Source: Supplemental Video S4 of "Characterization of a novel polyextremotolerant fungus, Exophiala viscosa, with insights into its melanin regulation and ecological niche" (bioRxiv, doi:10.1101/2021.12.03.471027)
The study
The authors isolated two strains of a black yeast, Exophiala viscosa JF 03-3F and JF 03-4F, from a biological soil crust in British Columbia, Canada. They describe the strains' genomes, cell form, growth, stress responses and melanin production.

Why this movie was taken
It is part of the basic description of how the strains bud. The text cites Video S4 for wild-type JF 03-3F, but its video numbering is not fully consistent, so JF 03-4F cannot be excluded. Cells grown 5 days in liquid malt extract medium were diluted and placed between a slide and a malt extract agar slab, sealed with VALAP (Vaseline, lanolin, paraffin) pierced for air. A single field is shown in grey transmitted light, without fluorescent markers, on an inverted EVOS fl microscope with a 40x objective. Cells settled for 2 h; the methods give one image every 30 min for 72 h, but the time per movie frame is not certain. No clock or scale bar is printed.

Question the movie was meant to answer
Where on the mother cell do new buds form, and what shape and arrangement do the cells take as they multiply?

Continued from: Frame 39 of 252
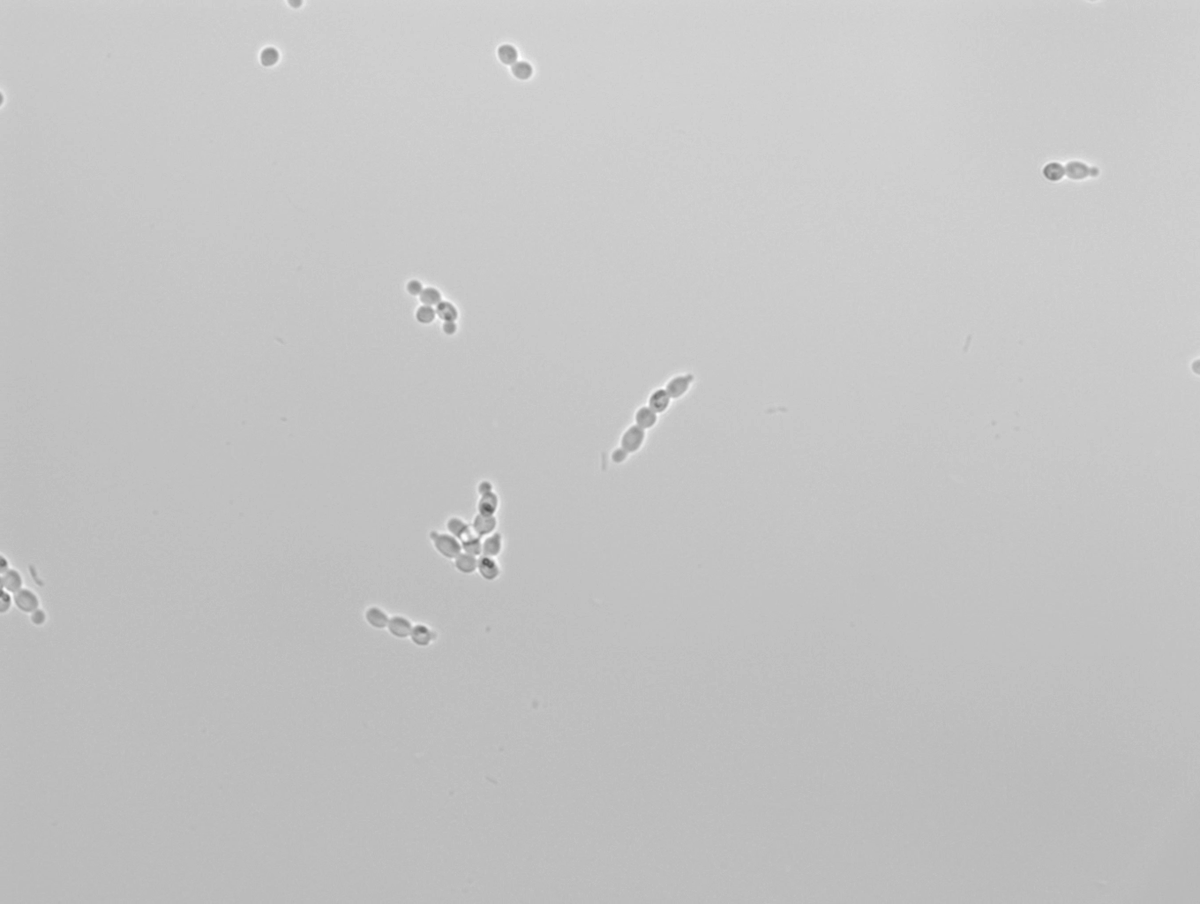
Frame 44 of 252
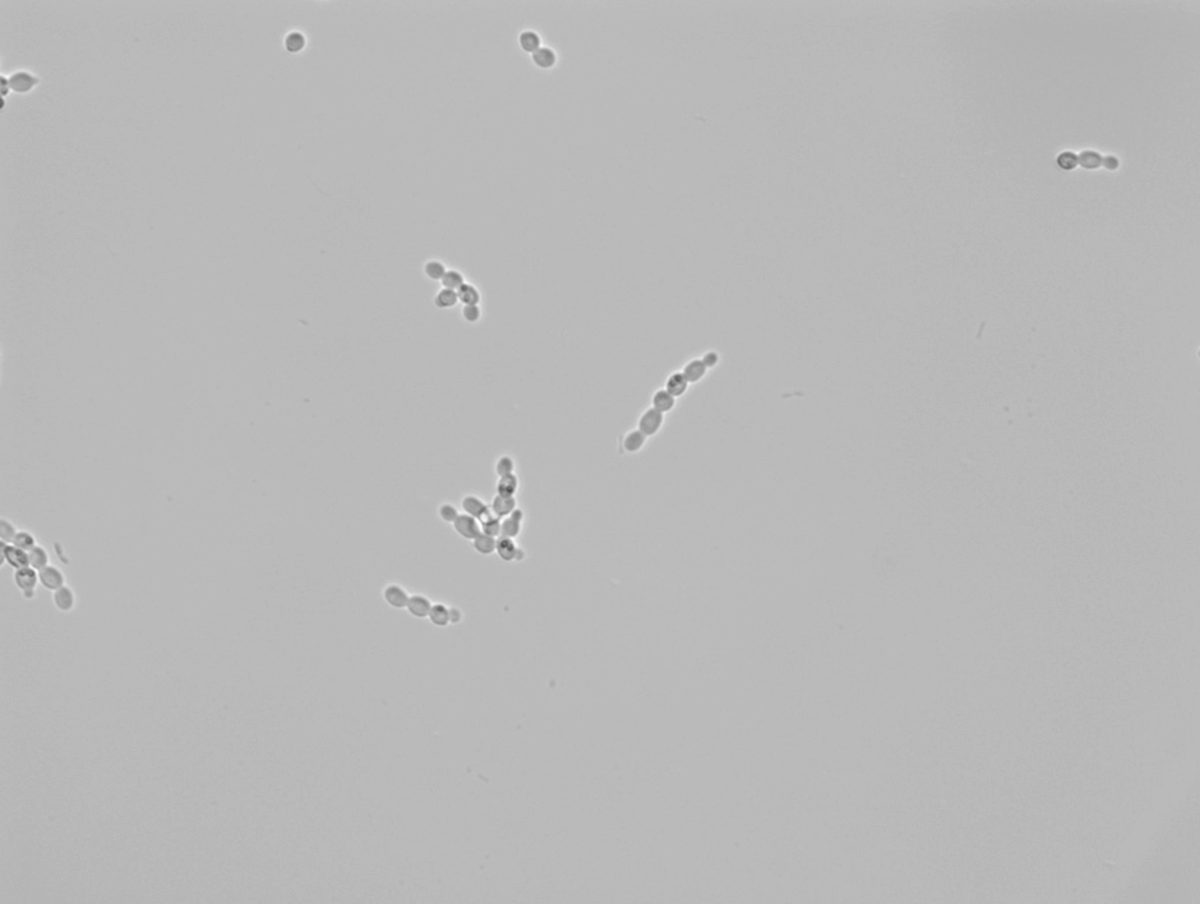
Polar buds are maturing into new chain cells while still attached, and more outer cells are entering the cycle. The lower bud of the four-cell chain and the outer bud of the central trio have changed from spheres to ovoids, as has the outer bud of the cluster that has drifted in at the lower left edge. This strengthens the round-then-axial pattern; growth probably spreads evenly over a young bud, then is refocused along the axis that will carry its own distal pole.

Younger buds follow behind: the right-hand pair's knob enlarges, the chain's upper tip becomes a distinct sphere, and the lower trio's founder-like cell now carries a small round bud, confirming that both its poles are occupied. In the lower cluster, both earlier tips have become buds and the inclusion-bearing bottom cell has added one facing outward.

The trio's last unbudded cell shows a slight bulge at its free end, still unconfirmed. Inner chain cells remain unbudded, the lone cell and upper pair have no clear bud, and no daughter visibly separates.

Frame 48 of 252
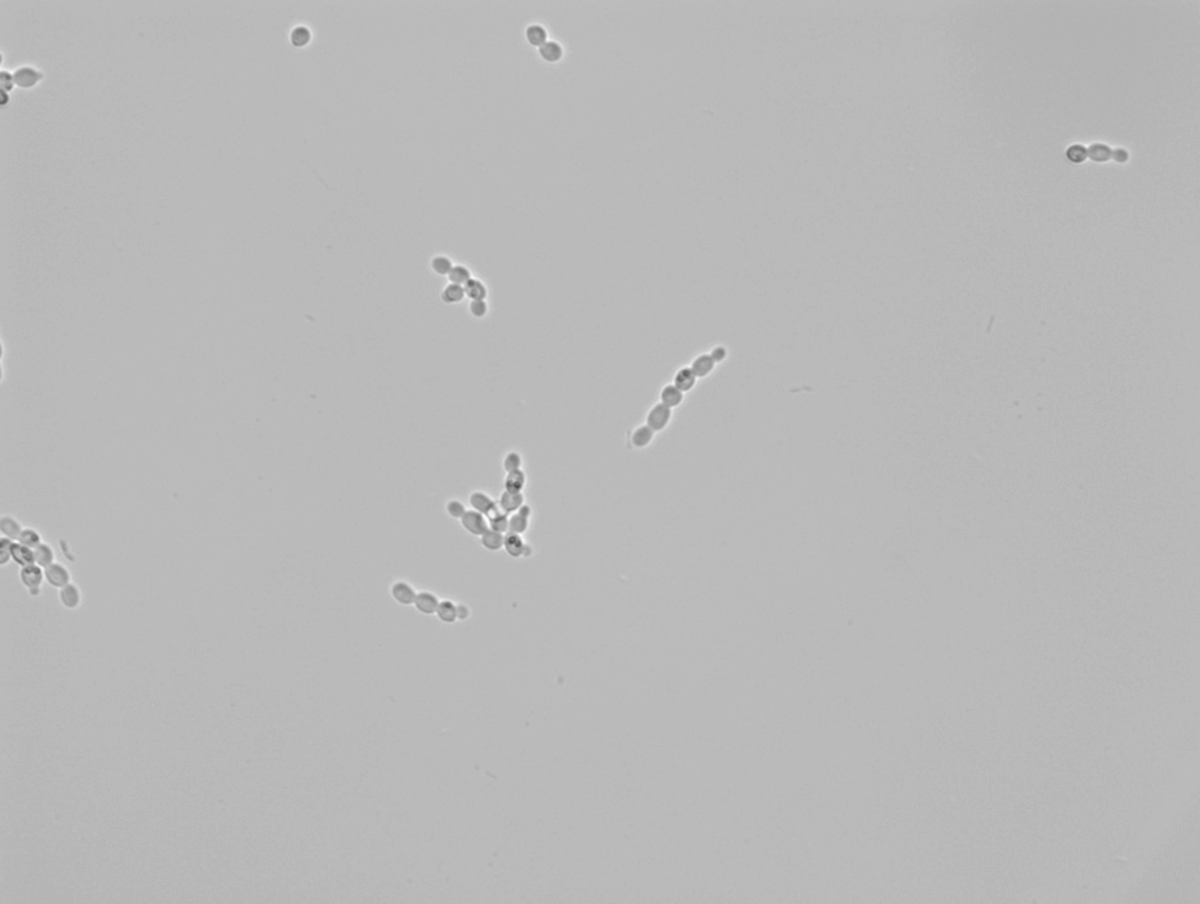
The cells show no readable change, because one exposure is held from frame 44 to 48; this is not a slow growth phase. In that view, an ovoid cell of a colony that has drifted in at the upper left carries a sharp point at its free end, another attached cell at the first stage of budding. The central trio's last unbudded cell keeps its bulge at the free end, but without a knob behind a neck it is still unconfirmed. Inner chain cells, the upper pair and the lone cell are unbudded.

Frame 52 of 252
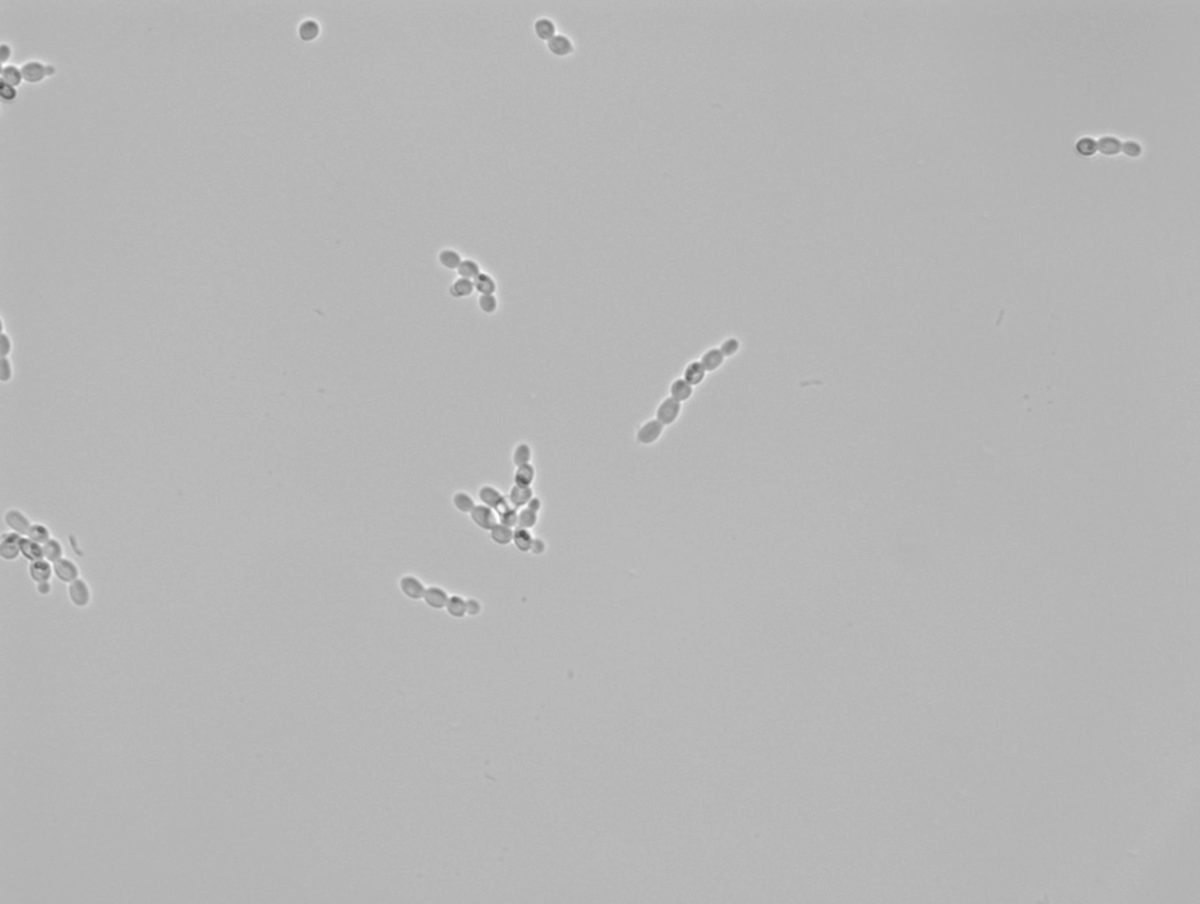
The cells are filling buds at sites already marked, and a daughter born during the movie is choosing its own. In the upper pair, which is the upper isolated cell and the daughter whose budding was seen from the start, the daughter now points away from its mother. This is the first followed daughter to show a possible bud site, and it lies near the pole opposite the junction; it needs a knob to be confirmed.

In the upper-left colony, the pointed cell now carries a small knob behind a neck. The bulge on the central trio's last unbudded cell persists at its free end, making a true bud likely; its pale, blurred edge suggests growth out of the focal plane.

Slightly older buds are becoming axial. The right-hand pair's bud and the four-cell chain's upper bud have gone from near-spherical to ovoid while their mothers hold their size, extending the round-then-axial pattern to two more buds. The lower cluster's bottom bud and the lower-left cluster's small bud are fuller. The lone cell and inner chain cells remain unbudded, and no daughter visibly separates.

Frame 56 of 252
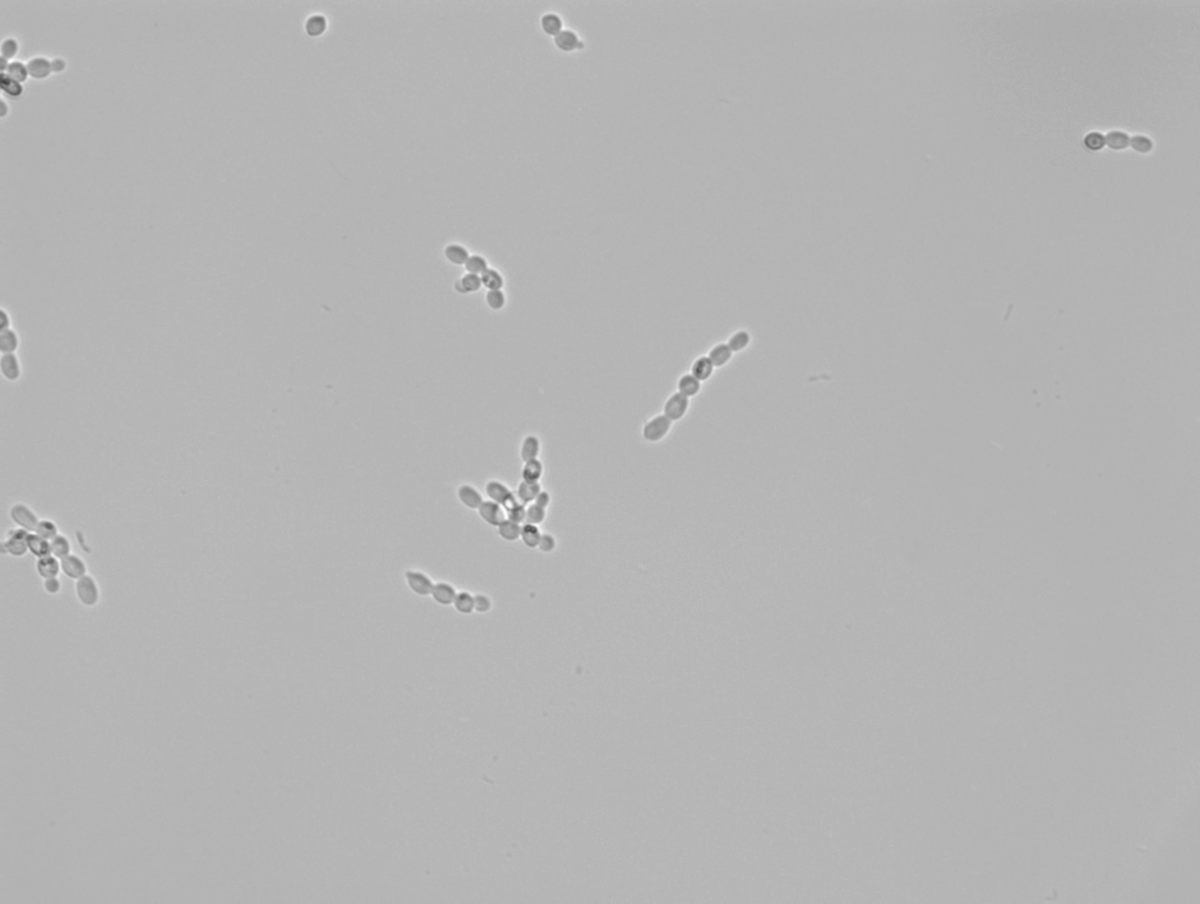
Two cells born during this movie are now budding in turn while still joined to their mothers. In the upper pair, the followed daughter's point has become a small knob, near the pole opposite its mother. In the lower trio, the outermost cell, first seen as the paler cell's pointed tip around frame 13, becomes pointed at its free end. It too points away from its mother, so polarity machinery probably favours the distal pole for a daughter's first bud. The chain grows by daughters budding in turn, about 40 frames from one tip to the next here and nearly 50 in the upper pair. The lower trio's new tip still needs a knob and neck to be confirmed.

The knob on the upper-left colony's cell and the end buds of the right-hand pair and long chain are fuller. The central trio's last cell carries a pale crescent at its free end, consistent with a bud growing out of focus. The lone cell looks slightly angular but has no clear bud; inner chain cells stay unbudded, and no daughter visibly separates.

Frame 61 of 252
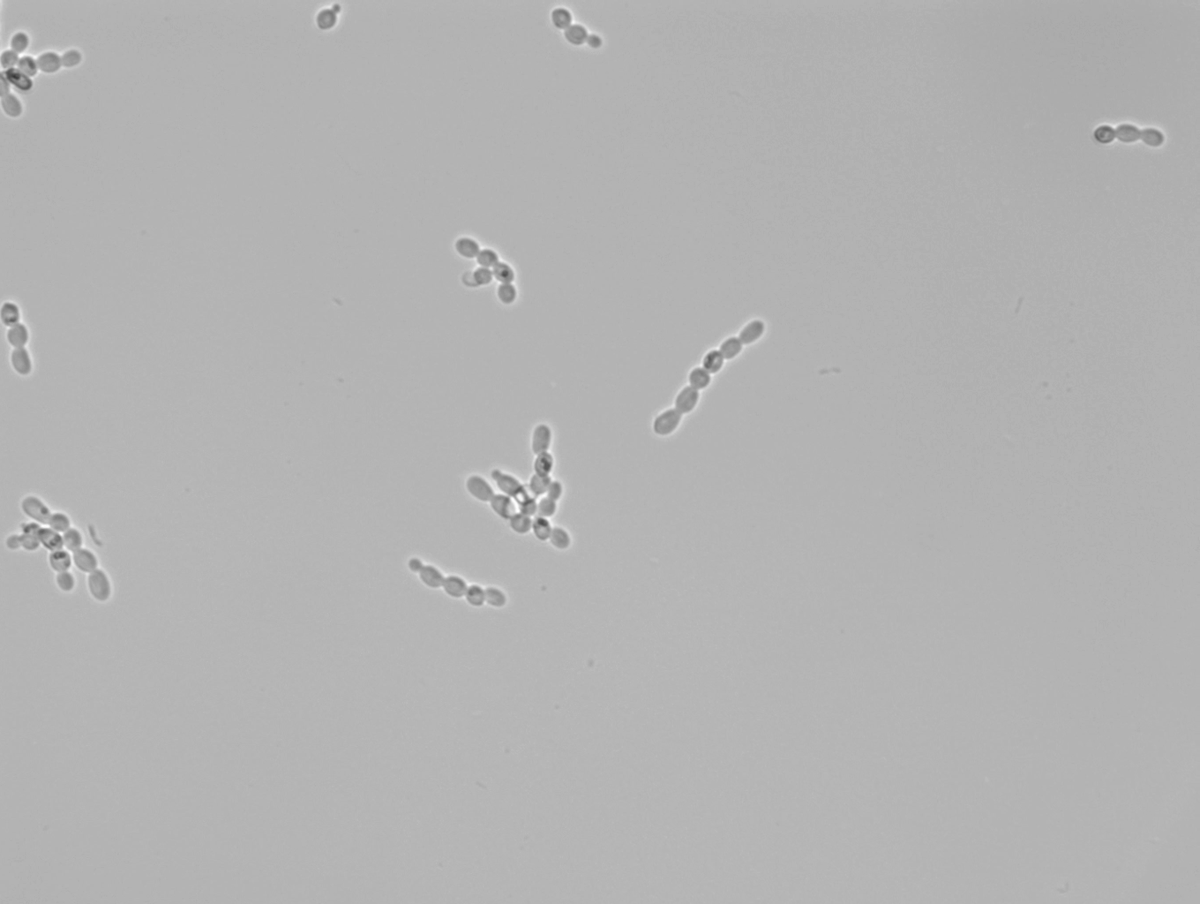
The daughter born in the lower trio is now a budding mother. The tip on its free end becomes a small knob behind a neck, still pointing away from its own mother, and then a larger sphere. This confirms distal-pole budding in a second followed lineage, again while the cell was still attached.

The lone cell has also raised its first bud, a point that becomes a knob. It was not dormant: its outline area has grown by about 60% since frame 1, so it was probably a small young cell that had to reach budding size first. Its outline is slightly oval, and the bud stands at one end of the long axis, so polar budding does not need an attached partner. In the lower cluster, a tapered cell ends the interval with a new bud facing outward.

Older buds keep filling: the lower trio's founder-like cell and the lower cluster's bottom cell now carry ovoid buds, extending the round-then-axial pattern. The central trio's last cell now has a clear rounded daughter at its free end, pale because it lies out of focus. The long chain's inner cells remain unbudded, and no daughter visibly separates.

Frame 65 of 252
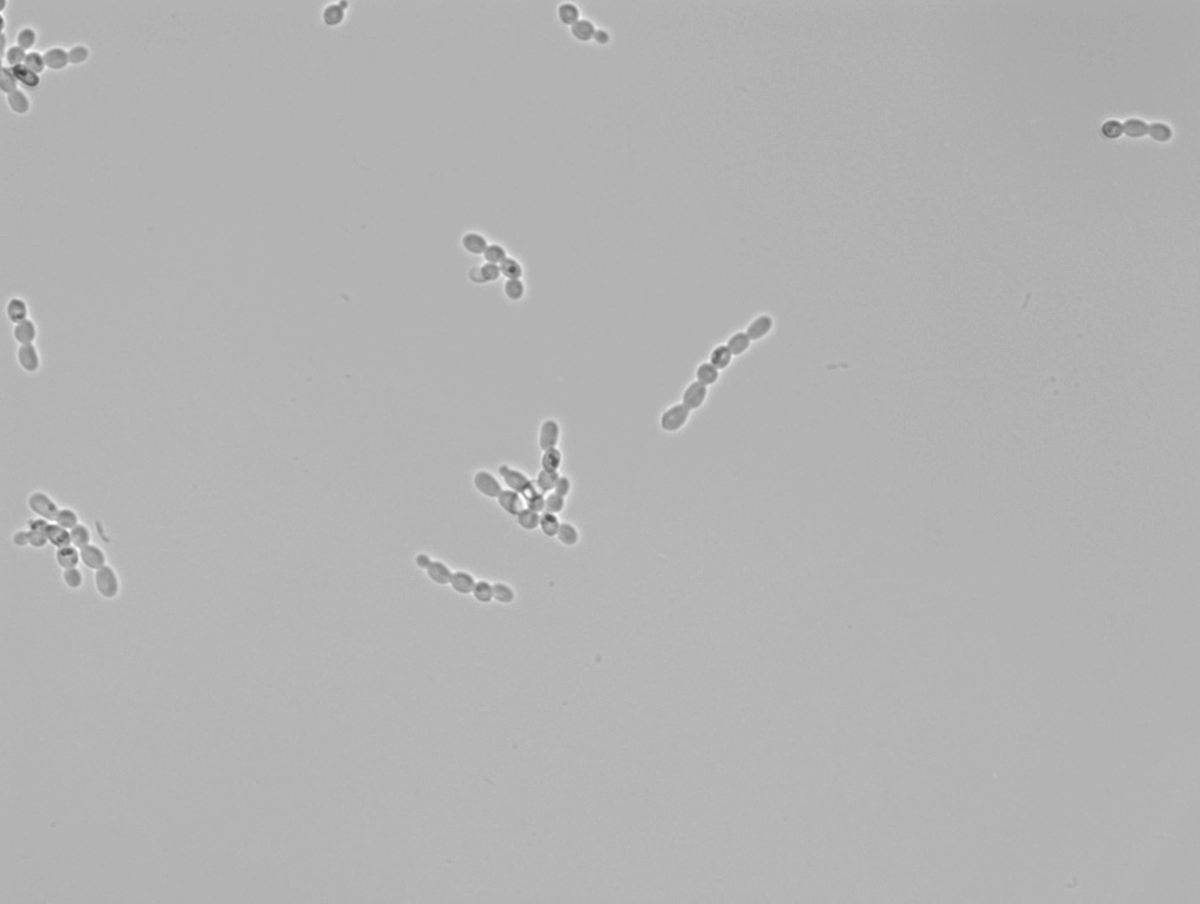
The cells show no readable change, because one exposure is held from frame 61 to 65; their stillness is not a growth pause. In that view the older daughters are full-sized. Both end cells of the long chain, which began as buds during the movie, match or exceed the inner cells in size yet have smooth free ends. They may still be completing nuclear division and septation, or preparing a first cycle; without a nuclear or wall stain, the movie cannot tell.

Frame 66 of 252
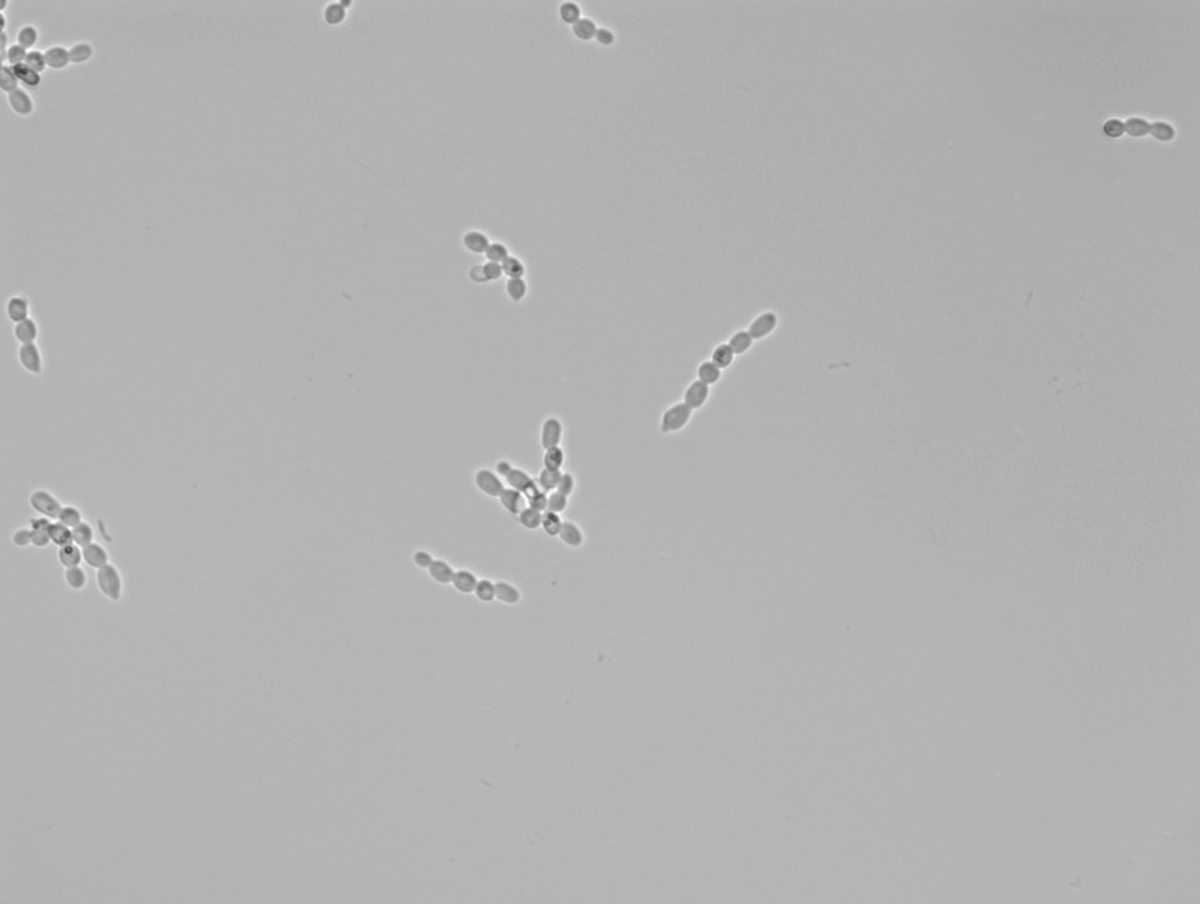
Several full-sized daughters have set up their first bud sites at their free ends within one exposure step. The lower end cell of the long chain, smooth in the previous exposure, now tapers to a small point away from its neighbour. An outer cell of the lower-left cluster and the end cell of the three-cell chain at the left edge have sharpened in the same way, and the central trio's mother-derived daughter shows a small tip. All four are still attached, and none yet has a knob and neck.

The long chain's lower daughter and the central trio's daughter both began as buds during the movie, about 40 frames ago, close to the tip-to-tip time of the followed lower-trio lineage. The chain's upper end cell began one exposure later and remains smooth, as a daughter's cycle starting at its own birth would predict. Focused secretion has probably just begun at these distal poles. The near-synchrony may reflect coarse image spacing rather than a shared signal.

